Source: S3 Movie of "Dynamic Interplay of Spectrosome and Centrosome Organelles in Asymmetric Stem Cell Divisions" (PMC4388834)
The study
The authors use live imaging of Drosophila testes to follow two organelles, the centrosome and the spectrosome (a spherical cytoskeletal organelle), in male germline stem cells (GSCs). GSCs surround the hub cells at the testis tip. The authors compare wild type with mutants lacking one of the organelles.

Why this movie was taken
It is the example of a DSas4 mutant GSC, which lacks centrosomes; a companion movie shows a DSas4-mut/+ control. Single greyscale fluorescence panel. Spectrosomes were visualised with Short Adducin-GFP; α-tubulin-GFP, used in the study for spindles and cell outlines, is probably also present, but the caption does not list the markers. Red arrowhead: spectrosome. Asterisk: hub cells. Yellow dashed line: boundary of the GSC or gonialblast (the differentiating daughter). Annotations are not in every frame. The side of the GSC facing the hub is called apical, the opposite side basal. A clock in minutes is printed in at least some frames; the last reads 59 min. The study's short recordings used 1 to 2 min intervals. No scale given.

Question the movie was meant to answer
Where is the spectrosome within the GSC relative to the hub, and does its position change over time?

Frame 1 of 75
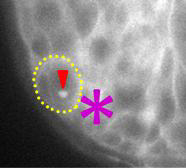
The fly testis renews its germline from GSCs gathered around the hub, a cluster of somatic cells whose short-range signals and adhesion keep them as stem cells. From other work, a wild-type male GSC usually holds one centrosome near the hub interface, so its spindle forms perpendicular to the hub: one daughter stays attached and the other is displaced as a gonialblast. The spectrosome, a ball of spectrin, adducin and membrane, usually lies elsewhere in the cell, often basally. This GSC lacks DSas4, needed for centriole assembly, and so has no centrosomes. The test is whether the spectrosome then holds a place near the hub, where it might supply the missing polarity cue, or wanders.

The outlined GSC abuts the hub and contains one compact Adducin-GFP body. This spectrosome lies in the apical half, offset from the cell's centre toward the hub but still separated from the interface by a band of cytoplasm. The dimmer region on its basal side is probably the nucleus, which excludes the cytoplasmic signal. With a rounded outline, a single spectrosome and no visible spindle, the cell is probably in interphase. One focal plane cannot show the spectrosome's full distance from the hub, and one frame cannot tell anchoring from transit.

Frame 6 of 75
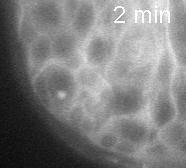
The spectrosome held its place over the first two minutes, remaining a single compact Adducin-GFP body in the hub-facing half of the GSC, with cytoplasm still between it and the hub interface. Any displacement is no larger than the drift of the surrounding tissue. So the spectrosome is not moving quickly without centrosomes, but two minutes cannot separate anchoring from slow wandering.

With the cell unmarked, the nucleus is better read as the round, dim area directly beside the spectrosome, so it lies more on the spectrosome's flank than strictly basal, as I had put it. The spectrosome appears to abut the nuclear edge. That could mean it is held in the crowded perinuclear cytoplasm, perhaps by microtubules or membrane, though a single plane cannot show attachment. The nucleus stays intact and no spindle forms, which supports interphase. Neighbouring cells change appearance as focus shifts slightly, so the spectrosome's small brightness change need not mean it lost material.

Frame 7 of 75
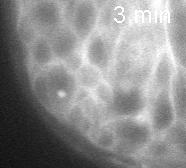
The spectrosome stays put for another minute: it remains one compact Adducin-GFP body against the edge of the GSC's nucleus, with no measurable move toward or away from the hub. The GSC is still in interphase, its nucleus excluding the cytoplasmic signal and no spindle forming.

The small, tightly packed cells beside the GSC, probably hub cells, now show sharper borders, while larger neighbours change outline together. That is best explained by a slight focus shift, not by cells remodelling within a minute. The spectrosome keeps its lateral position next to the nucleus through this shift, so the apparent stability is probably real in this plane, although movement in depth would be missed. Three minutes without centrosomes therefore shows no rapid transport, but a slow drift over the hour remains possible.

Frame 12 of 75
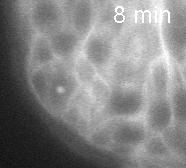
The spectrosome stays in the hub-facing part of the GSC through 8 min, still a single compact Adducin-GFP body separated from the hub interface by a band of cytoplasm. It shifts by roughly two-thirds of its own width, obliquely and if anything slightly away from the hub, but the GSC's interior shifts in a similar direction and neighbouring hub cell borders change as the focal plane drifts. I would not call that directed movement. Without centrosomes, then, the spectrosome is neither carried quickly to the hub cortex nor sent far basally.

The dim area that was beside the spectrosome now surrounds it in projection, which weakens my reading that it abuts the nuclear edge. It probably sits in cytoplasm just above or below the nucleus, blurred together in this plane. Crowding between nucleus and cortex could keep it nearly still without any tether, so steadiness alone does not prove anchoring. No spindle appears, consistent with continued interphase. The spectrosome's slight dimming accompanies a general loss of signal, so it need not mean disassembly.

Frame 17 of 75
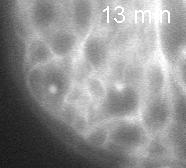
The GSC stays in interphase through 13 min, with no spindle, and its spectrosome remains one compact Adducin-GFP body well short of the hub interface. It shifts by about its own width, mostly in the first minute. Nearby nuclei drift the same way, leaving a net move of perhaps half its width, if anything slightly away from the small cells I take to be hub. That fits jostling in crowded cytoplasm better than motor-driven transport, and gives no sign that losing centrosomes draws the spectrosome to the hub cortex.

A neighbouring cell, probably also germline, now shows its own compact body at the edge of its nucleus, sharpening from a faint smear at 8 min. This is probably its spectrosome entering focus, since neighbouring cell borders change too, though its own movement in depth is possible; new assembly within five minutes is unlikely. Depth therefore limits how far a stable position in this single plane can be trusted.

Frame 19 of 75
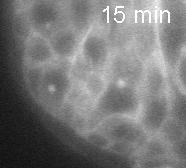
The GSC's spectrosome jostles without going anywhere over these two minutes. It remains a single Adducin-GFP body in the hub-facing half of the cell, still short of the small cells I take to be hub. It moves by less than its own width in the first minute and returns in the second, which fits passive motion in crowded cytoplasm or tissue and focus drift better than directed transport. No spindle appears, so interphase probably continues.

The neighbouring cell's compact body also persists and rounds up from a broader cap at the nuclear edge, shifting by less than half its width. If that cell touches the same hub cluster, as it appears to, it may be a second GSC. Both bodies remain visible while the hub cell borders blur, so the focal plane has probably moved again. The GSC's spectrosome looks smaller and dimmer, but the whole field dims too, so this is not evidence of disassembly.

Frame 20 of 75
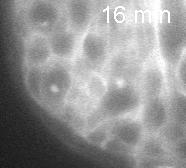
The GSC's spectrosome stays put in this minute, still a single compact Adducin-GFP body short of the small cells I take to be hub. It shifts by roughly a third of its width toward them, while the neighbouring cell's spectrosome barely moves. Simple sideways drift of the whole tissue therefore does not fully explain the step, but it is no larger than the earlier back-and-forth, so local jostling or a change in focal depth is more likely than transport toward the hub.

The GSC's nucleus is better defined and spindle-free, consistent with continued interphase. The spectrosome overlaps its rim, so a perinuclear position remains plausible, though a body just above or below the nucleus would look the same. Its signal recovers along with the brightness of the whole field, supporting the view that the earlier dimming was not disassembly. So far, losing centrosomes has produced neither stable docking at the hub nor visible long-range wandering.

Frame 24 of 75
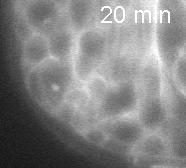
The GSC's spectrosome stays in place for another four minutes, still one compact Adducin-GFP body short of the small cells I take to be hub. It moves by only about a quarter of its width, so the small step toward the hub seen at 16 min did not begin a sustained approach. No spindle forms, consistent with continued interphase.

The neighbouring cell's spectrosome behaves differently in this plane: it fades by 18 min, remains faint and slightly nearer the hub at 19 min, and is barely detectable at 20 min, while that cell's nucleus persists. Outlines of the hub cells and of the GSC change over the same minutes, so it has probably slipped out of focus. Its own movement in depth is also possible; disassembly is less likely because it had also appeared only gradually. If this cell is also a GSC, its loss from view says nothing firm about mobility, whereas the outlined GSC's spectrosome has now stayed within a small region for 20 min, at least laterally.

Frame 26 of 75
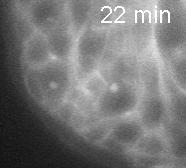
The neighbouring cell's spectrosome is back. It is absent as a clear body at 20 min, obvious by 21 min and rounder and brighter at 22 min, at the same nuclear edge where it was before. Return within a minute to nearly its old place argues that it had left the focal plane, by tissue drift or its own movement in depth, and had not disassembled. Its half-width shift over the last minute partly follows its nucleus. It lies close to the border of a small presumed hub cell, so if this cell is a GSC, spectrosomes in this mutant tissue do not all keep the same distance from the hub.

The outlined GSC's spectrosome barely moves in the first minute, then shifts by about a third of its width, slightly away from the hub. That is within its earlier jostling, and its dimming is probably focus. No spindle forms, so this GSC probably remains in interphase.

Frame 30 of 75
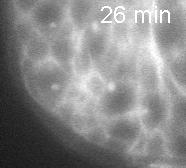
The neighbouring cell's spectrosome moves closest to the hub so far. Within the first minute it shifts by about a third of its width toward the small presumed hub cell, until its edge meets that cell's border in projection, and it holds there through 26 min. Its nucleus does not clearly follow, so local movement or a change in depth is likelier than whole-cell drift. If this cell is a GSC, its spectrosome can lie close to the hub interface without centrosomes, but three minutes beside it does not establish docking.

The outlined GSC's spectrosome instead makes a small excursion toward the hub by 24 min and partly returns, ending about a third of its width from its start. That is still passive-looking jostling. No spindle forms in either cell.

Two compact bodies also become visible in cells farther from this pair, one faintly from 23 min and one distinct only at 26 min. They are probably other germline spectrosomes entering focus, since nearby nuclei and borders change too.

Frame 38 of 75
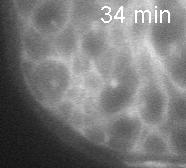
The outlined GSC's spectrosome fades without travelling sideways: it is clear through 29 min, weakens from 30 min, and by 33 to 34 min is only a faint smudge over the dim, probably nuclear, area. Its position shifts by no more than about half its width. Spectrosomes in more distant cells fade over the same minutes and cell borders change, so this one is probably leaving the focal plane. Its own movement in depth is possible, and loss of Adducin cannot be excluded yet. The cell looks rounder, but no spindle appears.

The neighbouring cell's spectrosome stays bright while it shifts by about half its width, and by 33 to 34 min a narrow gap separates it from the small presumed hub cell. That contact was therefore not lasting docking, or was partly an effect of projection. The dim area beside it now curves around it, suggesting a body nested in an indented nucleus or between two overlapping nuclei. Such crowding could confine it without centrosomes.

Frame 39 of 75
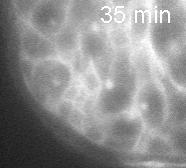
The neighbouring cell's spectrosome swings back toward the small presumed hub cell, moving a little over half its width in this minute and nearly closing the gap seen at 34 min. Its nucleus shifts much less, so tissue drift explains only part of the step. The spectrosome can evidently leave the hub-facing side and return within minutes without centrosomes, which looks more like a loosely confined body jostling beside the nucleus than one stably docked. A change in depth could contribute, because hub cell borders sharpen at the same time.

Among more distant cells, two compact Adducin-GFP bodies become distinct side by side where there had been a diffuse bright patch, one of them at the edge of a nucleus. The outlined GSC's faint body also becomes slightly clearer, hardly displaced sideways. Field-wide brightening accounts for some of this, but the shared sharpening supports the focus explanation for the earlier fading and makes loss of Adducin less likely. The GSC's dim area becomes paler and more even, perhaps from weakening nuclear exclusion. No spindle is visible in either cell near the hub.

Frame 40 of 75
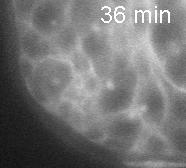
The neighbouring cell's spectrosome pauses beside the small presumed hub cell after its swing of the previous minute. It moves by only a small fraction of its width and stays in the notch of the dim, probably nuclear, area, which is what a loosely confined body would do between jostles. The hub cell's borders blur and shift while the spectrosome does not, so whether the two touch cannot be judged in this plane, and one minute of rest is not evidence of docking.

The outlined GSC's spectrosome remains a faint Adducin-GFP smudge over its nuclear area, hardly displaced and still short of the hub. The slight clearing at 35 min does not continue, but the whole field also dims, so focus still explains this better than loss of Adducin. The pair of bodies among the more distant cells dims too, yet both remain recognisable at the cell junction. Neither cell near the hub shows a spindle.

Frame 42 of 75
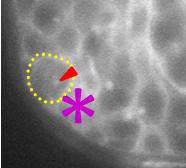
The GSC's spectrosome lingers in the hub-facing half of the cell, faint and hardly displaced since 36 min. It looks slightly more distinct at 37 min, and the authors' arrowhead then points to it, confirming that this smudge is the body they follow. Their asterisk supports my hub identification, and the spectrosome still stops short of that interface.

The authors' outline follows almost the whole rounded grey area, so I was probably wrong to call that area nuclear; it looks more like most of the cell. It lacks the distinct dark nucleus still visible in neighbouring cells. Rounding with lost nuclear exclusion could mean approaching or early mitosis, but a section missing the nucleus would look similar, and no spindle is visible. Interphase is therefore less certain.

The neighbour's spectrosome also stays beside its nucleus, near the hub. Over this short interval, both bodies stay put without centrosomes.

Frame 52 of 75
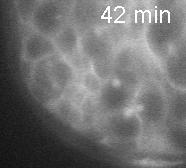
The outlined GSC is probably in mitosis, with its spectrosome held on the hub-facing side. At 38 min the spectrosome sharpens beneath a faint arc, so its earlier fading was not lasting Adducin loss. From 39 min a weak band runs from it into the cell and away from the hub, with dimmer regions on either side, still visible at 42 min. If α-tubulin-GFP is present, this could be an acentrosomal spindle with the spectrosome near its apical end, tilted very roughly 20 to 40 degrees from the line to the authors' hub marker. In DSas-4 mutant female GSCs, one pole of every acentrosomal spindle scored lay at the spectrosome (PMC1971134). A strip of cytoplasm between overlapping nuclei is the main alternative, since the band is faint and no chromosomes are labelled. No cleavage is evident.

The spectrosome shifts only a fraction of its width, and the authors' arrowhead confirms its position at the hub-facing end of the band. The neighbouring cell's spectrosome instead drifts nearly its own width away from the hub, farther than its nucleus, so proximity to the hub does not ensure lasting attachment.

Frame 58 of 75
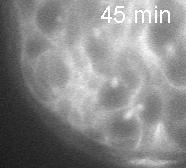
The GSC's spectrosome stays on the hub-facing side, shifting by only a fraction of its width. It is clearest at 43 min, then softens, and the authors' arrowhead still places it just short of the hub. The weak band persists at 43 min, breaks up by 44 min and is gone by 45 min. The authors' outline follows the cell itself, which is rounded and shows no sharply bounded nucleus, so the cell is probably still in mitosis. Loss of the band could mean spindle disassembly, anaphase or a spindle leaving focus; no furrow appears yet.

A small cell beside the testis sheath gives a clearer comparison. Its dim nucleus is gone by 42 min, and at 44 min a bright wedge forms inside it, still there at 45 min. This is probably a spindle assembling after nuclear envelope breakdown, which supports α-tubulin-GFP being present. With no Adducin-GFP body visible, the cell may be somatic or germline.

The neighbour's spectrosome only jostles beside its nucleus, without returning to the hub. The more distant pair of Adducin-GFP bodies, distinct since 35 min, now partly merges into a short rod, possibly through focus.

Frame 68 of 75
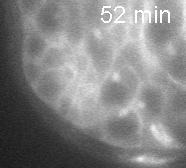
The GSC is dividing, and its spectrosome appears to go to the hub-side daughter. At 45 min the mother is one rounded cell; by 46 min it lengthens and notches, by 47 min a pale boundary crosses it, and by 48 min the authors' outline pinches into two lobes, one beside the hub, the other farther away. By 52 min a dim area is clearer in each daughter, probably a re-forming nucleus. Cleavage therefore takes only about three minutes, though final separation cannot be seen. The earlier band was probably an acentrosomal spindle, and its loss fits anaphase. The division axis is tilted, roughly 35 degrees from the line to the hub marker.

The spectrosome is barely visible, so its inheritance rests on the arrowhead, which places it in the hub-side lobe. Having lain near the mother's hub-facing end, it may have helped orient the spindle, but one division shows only correlation.

The cell beside the sheath also proceeds through mitosis: its broad spindle narrows, brightens and turns by roughly 45 degrees between 48 and 52 min. The neighbour's spectrosome just jostles beside its nucleus, without dividing.

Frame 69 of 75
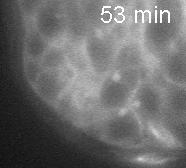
The clearest step in this minute is in the cell beside the sheath, where the spindle becomes a thinner, oblique bundle. That fits anaphase or early telophase, as microtubules gather between separating chromosomes, although no chromosomes are labelled.

Cytokinesis in the outlined GSC cannot be followed further, because cell borders soften and the whole field dims as focus drifts, and no authors' outline or arrowhead marks the daughters at 53 min. The two dim, probably nuclear, areas remain. The GSC's own spectrosome cannot be picked out reliably, so its inheritance by the hub-side daughter still rests on the earlier arrowhead, and whether the daughters remain joined is still open.

The neighbouring cell's spectrosome stays compact at the edge of its nucleus, moving only a small fraction of its width, consistent with local confinement without centrosomes. The more distant pair of Adducin-GFP lobes again looks joined by a weak bridge. Two lobes were already distinct at 35 min, so this is not one body newly splitting; a fusome spanning sister germ cells or two separate spectrosomes remain possible.

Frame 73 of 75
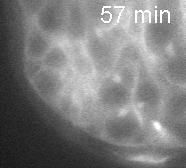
The cell beside the sheath appears to pass into telophase. Its oblique spindle is longest and thin at 54 min, then shortens by about 40 per cent by 57 min into a very bright, compact bar. This is probably the central spindle bundling toward a midbody as the cell cleaves, although no furrow is resolved. If the whole testis lacks DSas4, this cell too assembled and cleared a spindle without centrosomes.

The outlined GSC's division gains no further step; two distinct dim areas persist, consistent with two daughter nuclei. Without an outline or arrowhead, I cannot securely identify its daughters' spectrosome, so inheritance by the hub-side daughter still rests on the earlier annotation.

The neighbouring cell's spectrosome stays at the edge of its nucleus, having moved only a fraction of its width, so it probably remains loosely confined. The more distant two-lobed Adducin-GFP body is not steadily splitting: its lobes look joined at 54 to 55 min, then more separate by 57 min as the border between the adjoining cells sharpens. A fusome passing through an intercellular bridge or two spectrosomes meeting at a cell corner would both look like this.

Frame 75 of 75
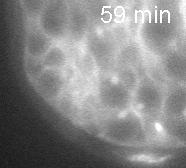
The germ cells near the hub hold steady to the end of the recording. The neighbouring cell's spectrosome stays compact at its nuclear edge, moving only a fraction of its width. A small dim area, probably another nucleus, appears beside it at 58 min, so focus is still drifting. The outlined GSC's two daughters keep their separate dim, probably nuclear, areas.

The cell beside the sheath ends with its bright bar condensed into a short oval, probably a midbody or late central spindle. It descends from that cell's spindle, so it is not a spectrosome of the outlined GSC's daughters. The more distant pair of Adducin-GFP lobes keeps nearly constant spacing across a junction where several cell borders meet, so the separation seen by 57 min was not progressive splitting. A fusome joining sister cells and two spectrosomes facing each other remain possible.

Over the hour, the GSC's spectrosome jostled but, while traceable, kept to the hub-facing side through apparent mitosis, and the arrowhead placed it in the hub-side daughter. This suggests a spectrosome can mark the apical side without centrosomes. Whether it is anchored or orients the spindle needs more divisions and the control.

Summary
In the testis, the hub keeps attached GSCs as stem cells. From other work, an apical centrosome normally orients the spindle so that one daughter stays at the hub. This DSas4-mutant GSC has no centrosomes, yet its spectrosome stayed in the hub-facing half of the cell. From 0 to 29 min the spectrosome was a single compact body that jostled by up to about its own width without a sustained approach to the hub. From 30 to 34 min it faded while the cell rounded, and from about 35 min the dim nuclear area became less distinct, probably mitotic entry. The spectrosome partly sharpened at 38 min. A faint band ran from it away from the hub at 39 to 43 min, probably an acentrosomal spindle, and was gone by 45 min. The cell notched at 46 min, a boundary crossed it at 47 min, and two lobes were outlined at 48 min, on an axis tilted roughly 35 degrees from the line to the hub marker. The arrowhead placed the spectrosome in the hub-side daughter. By 52 min each daughter had a dim area, probably a nucleus. A neighbouring, probably germline, cell kept its spectrosome beside its nucleus and did not divide, while a small cell beside the sheath went through mitosis from 42 to 59 min.

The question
The movie answers this partly. The spectrosome lies apically, near the hub but usually separated from the interface by cytoplasm. In the four outlined views before division (0 to 44 min) it lay 0.3 to 0.4 of the cell radius from the centre toward the hub, with small lateral movements and no lasting change of side. The clearest evidence is in frames 1 to 30, when the body is compact and traceable; frames 42 to 58 support an apical position before division, with help from the arrowhead. Inheritance by the hub-side daughter (frames 58 to 68) rests mainly on annotation, and after 52 min the body cannot be identified securely. In the companion control movie the arrowhead marks a basal spectrosome that goes to the outer daughter, so this cell differs from that one. The authors describe another DSas4-mutant GSC whose spectrosome moved from apical to basal, so an apical place is not fixed in this genotype. One focal plane hides movement in depth, and one cell cannot show whether the spectrosome is anchored or orients the spindle.

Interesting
1. The GSC's spectrosome faded as the cell rounded and stayed faint through division, while the neighbour's stayed bright. Adducin may partly leave the spectrosome in mitosis. Confidence is low, because distant spectrosomes also faded as focus shifted. Z-stacks with a chromosome marker and total spectrosome intensity would test this.

2. The neighbour's spectrosome neared a presumed hub cell at 23 to 26 min, withdrew by 34 min, returned at 35 min and drifted away by 42 min. It may be confined beside the nucleus and not docked. Confidence is moderate for the lateral movement, low for the mechanism. Three-dimensional tracking relative to nucleus and hub, with and without microtubule depolymerisation, would separate tethering from crowding.

3. The band leading from the GSC's spectrosome suggests that one acentrosomal spindle pole lay there, as in DSas-4 mutant female GSCs (PMC1971134). The sheath-side cell, in contrast, built a bright spindle at 44 min with no visible spectrosome, turned it at 48 to 52 min and condensed it into a bar by 55 to 59 min. Confidence is high that this cell divided, low for its identity and for the spectrosome's role. A germline marker and spindle orientation scored with and without a spectrosome would test this.

4. Two Adducin-GFP bodies, side by side between more distant cells from 35 min, sometimes merged into a rod and straddled a cell junction by 57 to 59 min. They could be a fusome in an intercellular bridge or two spectrosomes facing each other. Confidence is low. A ring-canal marker and photobleaching one lobe would help distinguish these.

